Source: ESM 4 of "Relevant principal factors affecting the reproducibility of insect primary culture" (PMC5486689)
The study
The authors dissect fat bodies from diapausing last-instar larvae of the Japanese rhinoceros beetle, Allomyrina dichotoma, culture pieces of them (explants) in Shields and Sang M3 insect medium with 10% fetal bovine serum, and record which cell shapes are present over time, to compare variation between donors and between dishes. They also examine the identity of the cultured cells.

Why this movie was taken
It records living cells that have come out of an explant and are attached to the surface of the culture dish. It is a single phase-contrast view, with no experimental treatment, stain or fluorescent marker described; colours are therefore not reporters. The pink-red spot near the centre of the frames is not explained in the paper. Donor larva, age of the culture, magnification, frame interval and duration are not given, and there is no scale bar or clock. Many frames in the file are repeats.

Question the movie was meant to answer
How do the attached cells behave over time; do they change shape or position, and if so, where and with what timing?

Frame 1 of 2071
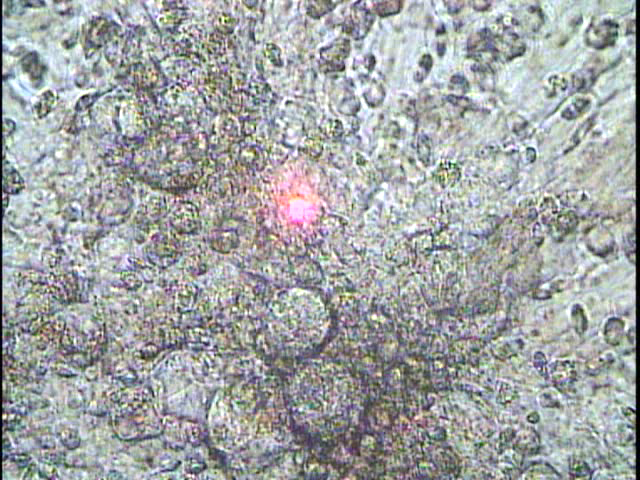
The system is a primary culture of larval beetle fat body, the insect's main storage and metabolic organ, roughly combining the roles of liver and adipose tissue. Its large trophocytes stockpile lipid, glycogen and protein, which help sustain a diapausing larva. In the animal, hemolymph bathes this tissue, so an explant can also carry hemocytes, tracheal cells and sometimes muscle. In other insect cultures, hemocytes leave the tissue, adhere, spread by remodelling actin, crawl and aggregate. The movie asks whether the attached cells here change shape or position, and when.

The culture already holds cells in several states. A dense, granular, crowded mass includes large rounded bodies, probably swollen trophocytes or vesicles, though shape alone cannot identify them. Where the mass thins, many small cells remain round or oval, suggesting weak spreading, while others have become spindle-shaped; one extends a thin process along the substrate. Faint, streaked material beneath them could be very flat cells or matrix. The small cells are plausibly hemocytes, but no marker confirms this.

Unstained cells stand out by refractive index, so darkness or graininess cannot establish health or identity. This single frame shows adhesion and varied shapes, but not yet migration, contraction or division.

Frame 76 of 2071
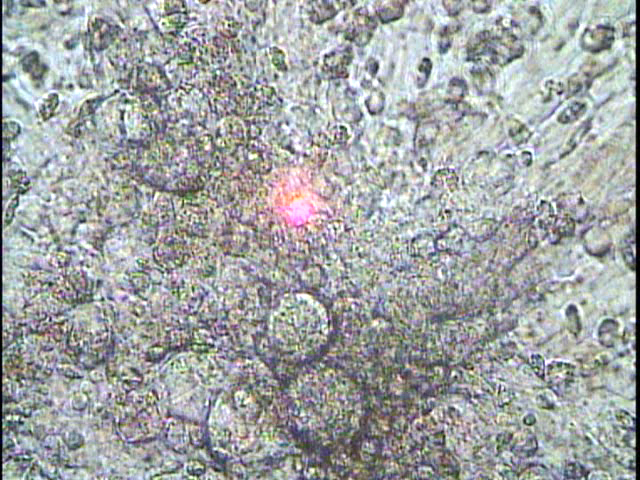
The attached layer contracts abruptly, as one connected tissue. Its cells hold still for about forty frames, then those on both sides converge within some twenty, peaking near frame 65 and only starting to ease by the end. Cells opposite the thin margin travel furthest, about a third of a small cell's width; cells on the thin side move about a quarter, and the large rounded bodies between them about a fifth, toward the densest part of the mass. Opposite movements within one field rule out simple stage drift, and such speed and unison do not suit crawling. A contractile element in or beneath the mass is probably pulling through actomyosin tension, carrying the rounded cells as passengers.

Next to the mass, the broad granular patch narrows into oblique streaks, because its outer flank is drawn in more than twice as far as its inner flank. Tissue is therefore being compressed there. Some rounded outlines within the mass fade while others sharpen, so the tissue may also change depth as it contracts. At the far edge, a cluster seems to lengthen only because the pull draws a slender neighbour into view. I see no clear division or rupture.

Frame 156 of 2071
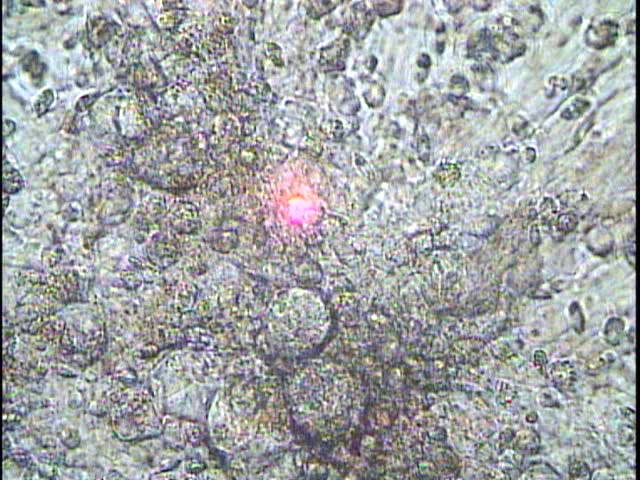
The attached layer relaxes fully. Cells on the two sides, which had converged on the mass, slide back outward, and the large rounded bodies return with them. Most of this recoil comes in the first thirty frames, more slowly than the contraction that preceded it; it then tails off and the layer lies still, with nearly every cell back where it began. The narrow oblique streaks beside the mass also broaden again into a granular patch.

This is a reversible pull and release, with no lasting compaction. The slower return suits passive recoil of stretched matrix and attachments once an active force falls. Neighbouring cells shift together and end beside the same neighbours, so a shared contractile sheet or fibre is probably moving them, with little individual crawling. Muscle carried over with the explant is one candidate, but no marker identifies it and one reversal does not establish rhythm.

The slender cell drawn into view at the far edge slips out of the field again, so its apparent change of length reports tissue movement, not contraction of that cell. Altered depth may contribute to changing outlines inside the mass.

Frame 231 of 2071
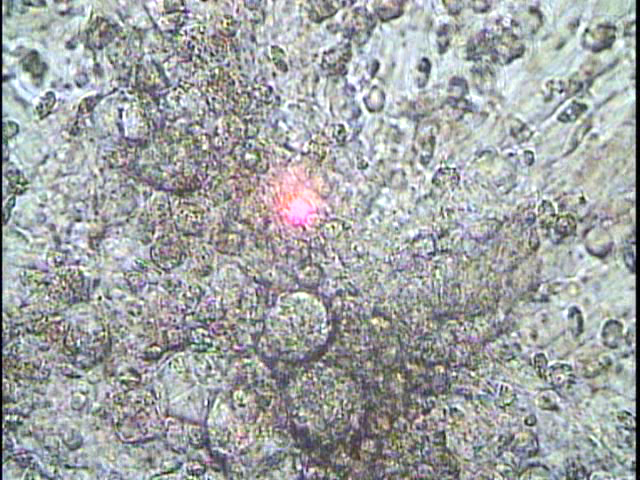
The attached layer pulls again after resting, so the first pull and release was not a one-off. Its cells hold still for nearly the first half of the interval, then both sides move in together from about frame 190, peaking near 213, with the same directions and reach as before. The granular patch narrows into oblique streaks at the same time and broadens first: by the end it has regained about three-quarters of its inward shift, while cells farther out on either side have regained less than half. Release may therefore begin locally there, with the rest of the layer held by slower elastic elements.

All the regions start moving almost together, so tension reaches right across the mass within a few frames. The abrupt onset and repeated pattern favour a contractile fibre or sheet, plausibly muscle carried over with the explant, over crawling. Two pulls suggest recurring contraction, but do not establish a regular rhythm. Some small cells look longer, through stretch or a tilt in focus.

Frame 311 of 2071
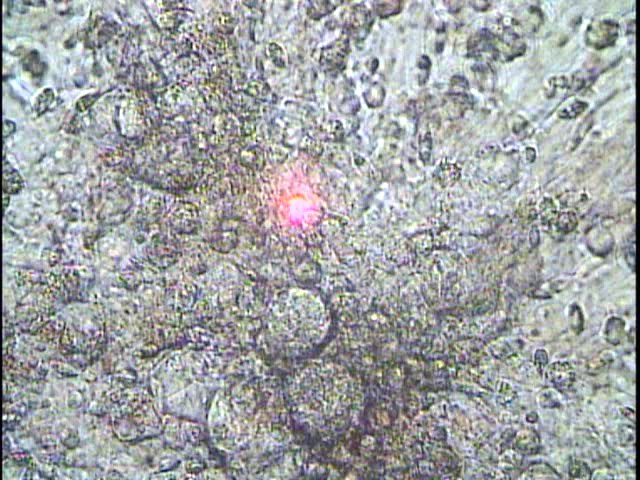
The attached layer releases its second pull and then rests, completing a second cycle of tension and recovery. Cells on both sides ease outward and the large bodies return, mostly early in the interval; all then hold their positions beside the same neighbours. The return of the whole layer strengthens the idea that tension crosses the mass through a shared sheet or fibre, and it argues against net migration.

A quick pull followed by a slower release and a longer rest would suit a muscle fibre that is activated intermittently, with elastic matrix and attachments restoring its length, but the contractile cell remains unidentified.

Some rounded outlines inside the mass fade while a tapered cell near the far edge sharpens. The contracting tissue probably shifts depth as it relaxes, so these are not secure evidence of shape change or cell loss.

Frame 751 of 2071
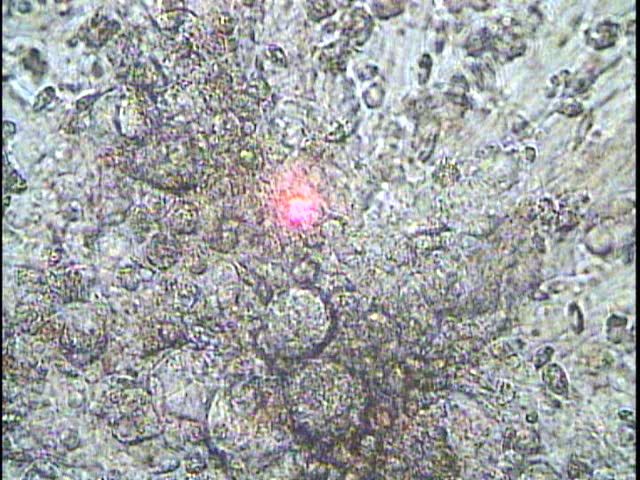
The attached layer contracts three more times, peaking near frames 361, 511 and 661, while individual cells at its thin margin slowly change shape. After each pull the large rounded bodies, the granular patch and most neighbours return to the same places. This fits elastic recoil without lasting compaction, tearing or obvious detachment. Muscle remains the best guess for the motor, though unproven.

At the thin margin, a round, granular cell becomes a smooth-edged, lengthening oval. The small oval cell touching it tilts over, a nearby rounded cell grows darker and more angular, and another oval cell turns flatter above a slender neighbour. These changes build over hundreds of frames and persist between pulls, while adjacent cells stay sharp and in place. Spreading or polarising cells, remodelling actin and adhesions, are the likeliest cause. In this species' hemolymph, granulocytes are round and granular and change shape when immunologically activated (PMC4452365), so the lengthening cell could be one, but no marker shows it.

Several granular bodies inside the mass are also better outlined. They may have settled or changed depth, so they are not evidence of new cells.

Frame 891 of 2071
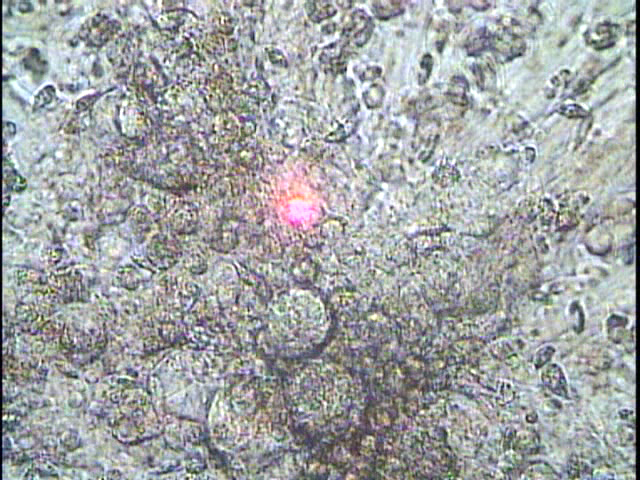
The layer contracts once, peaking near frame 816, and recovers without lasting compaction: the large rounded bodies, the granular patch and their neighbours end where they began. Cells on the thin side and those on the opposite side move inward together and the patch narrows into streaks; all then recover. Cells out to the far edge on the opposite side take part, and they travel furthest, so the pulled sheet extends beyond the field on that side. The convergence seems to centre on the dense mass, where the contractile element probably lies or is anchored.

Some small cells at the thin margin continue to change outline. The granular cell that had been lengthening is now a teardrop with a tapered end, and a flattened oval cell has met the slender one beside it, so that together they form a bent hook. A rounded cell near them stays dark and angular. Because they have barely left their places and their neighbours keep the same sharpness, local actin remodelling and changing adhesion are more likely than migration or a focus change. I see no clear division or detachment.

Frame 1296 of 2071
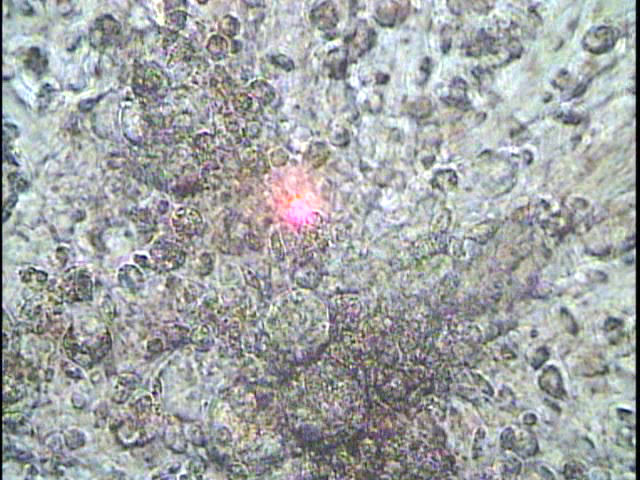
The tissue contracts three times, peaking near frames 973, 1125 and 1281, with no lasting change in layout. Cells on both sides converge as before and return after the first two pulls; at the end the third is only beginning to release, so they still sit well inward and the granular patch is streaked. The motor still pulls over about the same distance as at the start, and its elastic attachments still restore the layer.

Around frame 1180, many rounded, granular cells inside the mass become crisp together while the large central body and slender margin cells lose their edges. A refocus best explains this abrupt, field-wide change, so it shows depth rather than rounding up or new cells. The mass is layered: numerous poorly spread cells, singly and in small groups, occupy a different level from the large bodies. Their granules could suit fat-body cells or granular hemocytes; no marker decides.

The teardrop cell and the hooked pair at the thin margin keep their forms before the refocus. Their remodelling therefore does not depend on it, although outlines seen afterward cannot be compared directly.

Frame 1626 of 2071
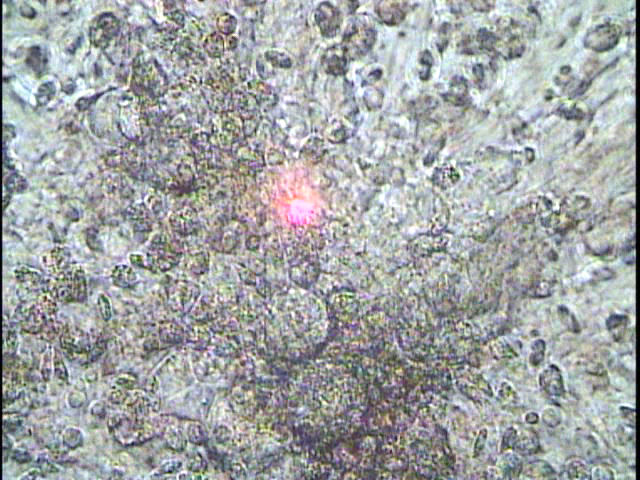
The attached tissue contracts twice more, near frames 1430 and 1585, while the plane of focus moves through it and most of the way back. Both pulls draw the two sides together over the usual distance, whichever level is sharp, so several layers are carried as one. At the end the second has almost fully released: rounded cells opposite the thin margin have moved back outward and the granular patch is broad again. The small granular cells blur out together, then reappear in nearly the same places; that is not coordinated rounding or loss.

At intermediate levels, several large bodies show smooth, dark rims and pale interiors, while fine streaks and slender cells sharpen on the thin side. The large bodies are therefore probably spheres embedded in the mass. They could be fluid-filled vesicles or swollen trophocytes, since spheres act as lenses and can mimic pale contents. At the farthest level the granular patch resolves into densely packed, fine refractile grains. No cross-striations are visible there, though this resolution may not show them.

At the thin margin, the small oval cell beside the teardrop cell has swung upright and looks two-lobed. Rotation, folding or an overlapping cell could explain it; division cannot be claimed.

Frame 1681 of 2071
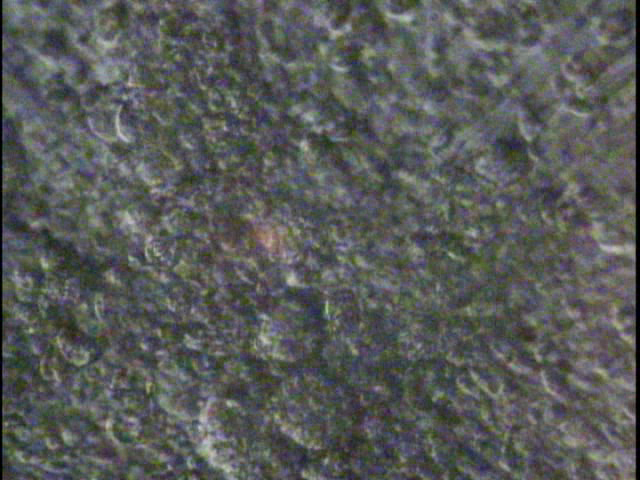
The tissue finishes a slow relaxation and then rests, with no change in organisation. Cells on the far side creep a little farther outward early on, completing the recoil from the last pull. The large central body, the curved edge of the rounded body near the upper mass and the rounded bodies at the mass's lower end all keep their places through abrupt changes in lighting. The small granular cells vanish and briefly reappear as the light changes, because their outlines lose contrast, so this is not spreading, detachment or death.

Under the uneven light, several large bodies show bright crescents, which fits the curved, refractile surfaces inferred earlier but cannot separate fluid-filled vesicles from swollen trophocytes. At the darkest moment, thin and sometimes branching lines scatter light across the layer. They could be cell borders, matrix fibres or fine tracheal branches carried over with the fat body; none can be identified.

The central coloured spot shifts while these landmarks stay, and it had stayed put while earlier pulls carried its neighbours past, so it is probably optical, not a pigmented cell. Once the light steadies, the visible structures hold still; a pull of the usual size would have shown, so the contractile element is at rest.

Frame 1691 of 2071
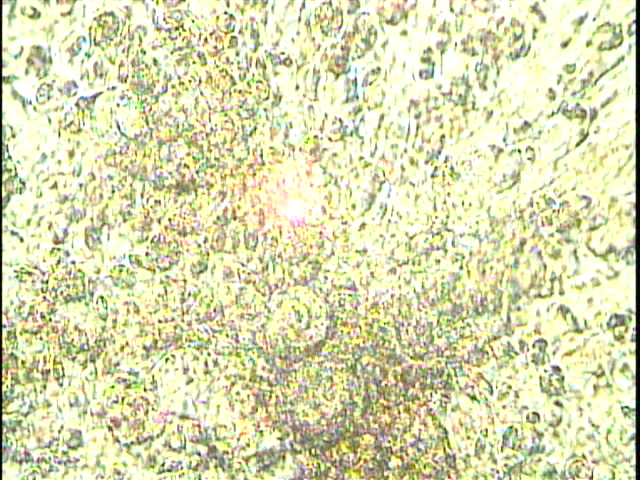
The tissue keeps its organisation, and the small granular cells that lost their outlines as the lighting changed are visible again within a few frames. Cells could not plausibly detach, round up and reattach across the whole field that quickly, so this supports the earlier view that they had persisted unseen. The large central body, the rounded body below it and the curved rim near the upper mass all remain in essentially the same places.

The large central body now shows a ring and granular detail inside its rim. This could be internal structure, or a small cell lying above or below it in the layered mass. A curved, refractile sphere can also produce such rings, so the view does not decide between a vesicle and a swollen trophocyte.

On the thin side, slender profiles and streaks still run obliquely, consistent with cells or matrix aligned along a line of tension. The strong exposure change makes small displacements unreliable, so neither contraction nor rest can be established here.

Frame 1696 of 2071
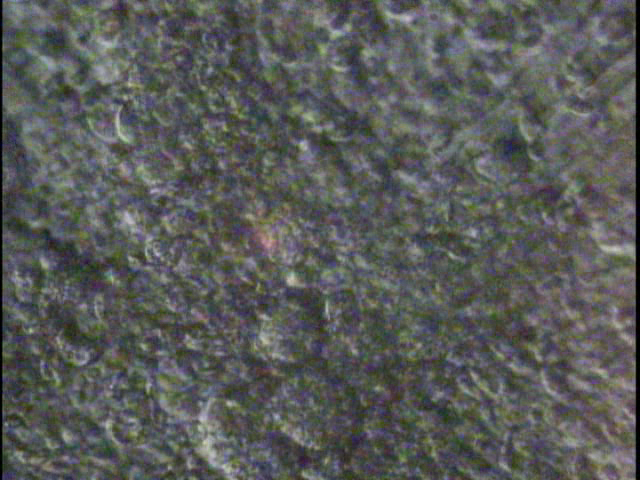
The tissue shows no clear biological change here. Nearly every small granular cell loses its outline between one frame and the next, far too fast and too uniformly for cells to flatten, detach or die, and it coincides with an abrupt change to dim, shadowing light. The curved rim of the rounded body near the upper mass and parts of the large bodies remain in about the same places. Over the next few frames the visible cells and rims hold still apart from a very slight shared shift, so no pull can be recognised.

The ring inside the large central body is no longer distinguishable, which leaves open whether it was real internal structure or an optical ring. Slender, one-sided edges beside the lower mass run across the direction of the streaks seen earlier. Because shadowing favours some edges over others, the last note's link between streak direction and tension needs caution, although a pale band on the thin side still follows the earlier direction.

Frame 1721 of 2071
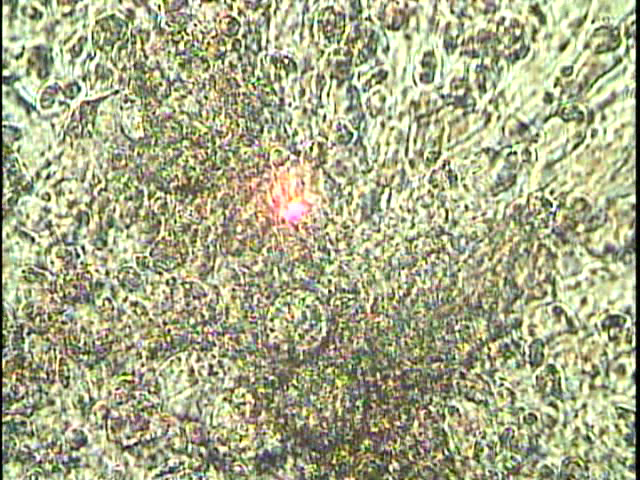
The attached tissue rests through the dim spell and then begins another pull just as the light returns. Cell rims and the large bodies stay fixed until about frame 1710. By the end, cells opposite the thin margin have moved well inward, those on the thin side have moved the other way toward the mass, and the large bodies have shifted toward its densest part. The directions match earlier pulls, so the contractile element has kept working through the changes in light. The small rounded cells regain their outlines across the field within a few frames, again too fast and too widespread for rounding up or reattachment.

On the thin side, slender cells or matrix strands once more run obliquely toward the mass under brighter, more even light. This restores some support for alignment along tension, and the cross-running edges in the last note were probably shadowing. Near the far edge, an angular profile stands out beneath a cell with a tapered process. It is probably being drawn out and shifted in depth by the pull.

The large central body again shows a granular interior within a ring. Its return makes real structure somewhat more plausible, without separating a vesicle from a trophocyte or overlying cells.

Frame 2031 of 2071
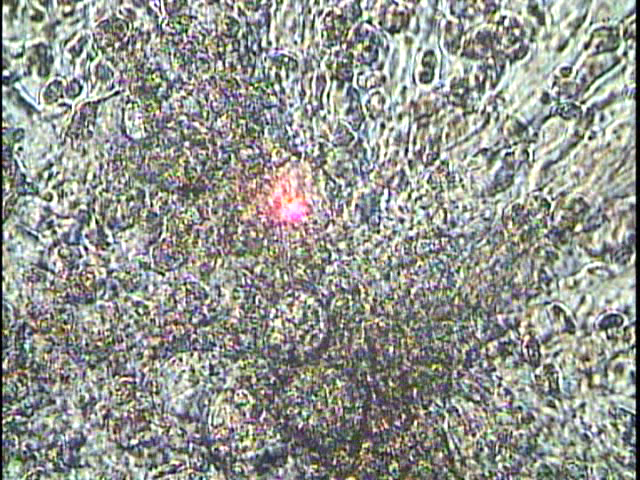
The tissue is still contracting and recovering. The pull under way at the start peaks near frame 1733 and releases; another follows, peaking near 1885, and a third is almost at its peak as the interval ends. Each time, cells opposite the thin margin move inward by about a third of a small cell's width, thin-side cells move the other way, and the granular patch across the mass narrows toward streaks. The angular profile at the far edge becomes more distinct below the cell with a tapered process. In between, the patch broadens, that profile fades and every region returns to its place.

This coupling suggests that the angular profile is stretched or lifted by the pull. Because the same neighbours return to the same places, an elastic, anchored network carrying intermittent pulls fits better than migration. Muscle remains the leading but unproven motor. The pulls are about 150 frames apart, as before, so the rhythm is even in frame count; without a known frame interval it cannot be given as a rate.

The large bodies also shift and return. The crisper oval cells on the thin side may reflect lighting or depth, not shape change. I see no clear division or detachment.

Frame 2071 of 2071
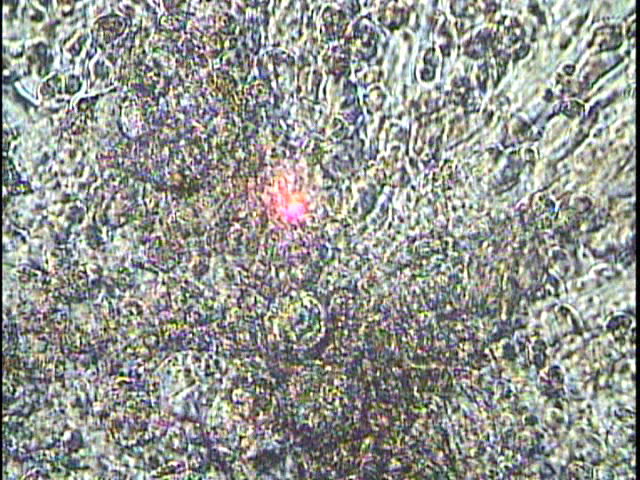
The tissue reaches the peak of its last visible pull near frame 2037 and is still relaxing when the movie ends. From then on, the angular profile below the tapered cell at the far edge loses its drawn-out outline, the rounded cells beside it move back outward and the cells on the thin side slide away from the mass. The large central body recoils too, by a smaller distance. About four-fifths of the far side's displacement has been recovered by the last frame. Opposite movements on the two sides argue against stage drift and fit elastic recoil as tension falls.

As the tissue slackens, the central body and its pale neighbour sharpen while many small granular cells blur, so the layers probably change depth, although a refocus could contribute.

Overall, the attached cells move mainly as passengers on an anchored sheet that contracts at even intervals, with little lasting migration and no clear division. A few cells at the thin margin also changed shape on their own, far more slowly. Muscle is the likeliest motor, but confirming it would need striations or a muscle marker.

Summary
This larval beetle fat-body culture behaves as an anchored, layered tissue pulled intermittently by an unidentified contractile element. In each pull the whole visible layer converges on the dense mass. Cells opposite the thin margin move furthest, about a third of a small cell's width; thin-side cells move about a quarter, and the large rounded bodies about a fifth. The granular patch narrows into streaks. Elastic recoil then restores the layout.

There are fourteen pulls, peaking near frames 65, 213, 361, 511, 661, 816, 973, 1125, 1281, 1430, 1585, 1733, 1885 and 2037. They are about 148–157 frames apart, so in frame count the rhythm is very regular, and their reach hardly changes. Each rises in about 24 frames, stays above half its height for about 35, and releases more slowly, with a tail. Frames 1, 156, 311 and 751 fall at rest; 76, 231 and 1296 fall in release, 1721 in the rise, and 2071 late in release.

Refocusing, near frame 1180 and between about 1325 and 1550, and lighting changes at about 1627–1720 alter the cells' outlines, not their organisation. Muscle remains the likeliest motor, but this is unproven, and no striations were seen.

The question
The movie answers most of it, in frames. Attached cells on both sides change position only briefly, being carried together toward the mass and back. Recovery is nearly complete by frames 156, 311 and 751, and no clear net migration or division follows.

Shape changes are of two kinds. Some outlines alter only with depth, and the far-edge cluster seems to lengthen in pulls mainly because a neighbour is drawn into view. At the thin margin, however, several cells change shape slowly between about frames 300 and 1100, at steady focus: a round, granular cell becomes a teardrop, its neighbour tilts, a rounded cell turns angular, and two slender cells meet in a hook. The missing frame interval prevents conversion to seconds. Cell identity remains unanswered.

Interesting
1. The tissue keeps a pacemaker-like rhythm. Its persistence through focus and lighting changes argues against a looped clip. Muscle need not have nerves to do this: a *Drosophila* mesodermal cell line matured with ecdysone forms networks that contract spontaneously (PMC10393297). The motor could therefore be a carried-over muscle fragment or muscle that matured in the dish. I am confident of the regularity in frames, but not of the source. Calcium imaging, phalloidin for striations, and proctolin, a standard stimulant control for beetle heart and gut muscle (PMC7235380), would test it.

2. One round, granular cell at the thin margin becomes a teardrop over several pulls, while neighbours hold. This suits spreading or polarising, perhaps of a granulocyte; those of this species are round and granular and change shape when activated (PMC4452365). I am confident of the shape change and unsure of identity. A membrane dye in focal stacks, with and without an actin inhibitor, plus a hemocyte marker, would test this.

3. The granular patch is among the most compressed regions, and it lets go before the cells farther out. It may lie next to, or contain, the contractile element, or may simply be the softest link. My confidence in the timing is moderate. Laser-cutting there would map the tension, and lipid and nuclear dyes would distinguish trophocytes from vesicles.

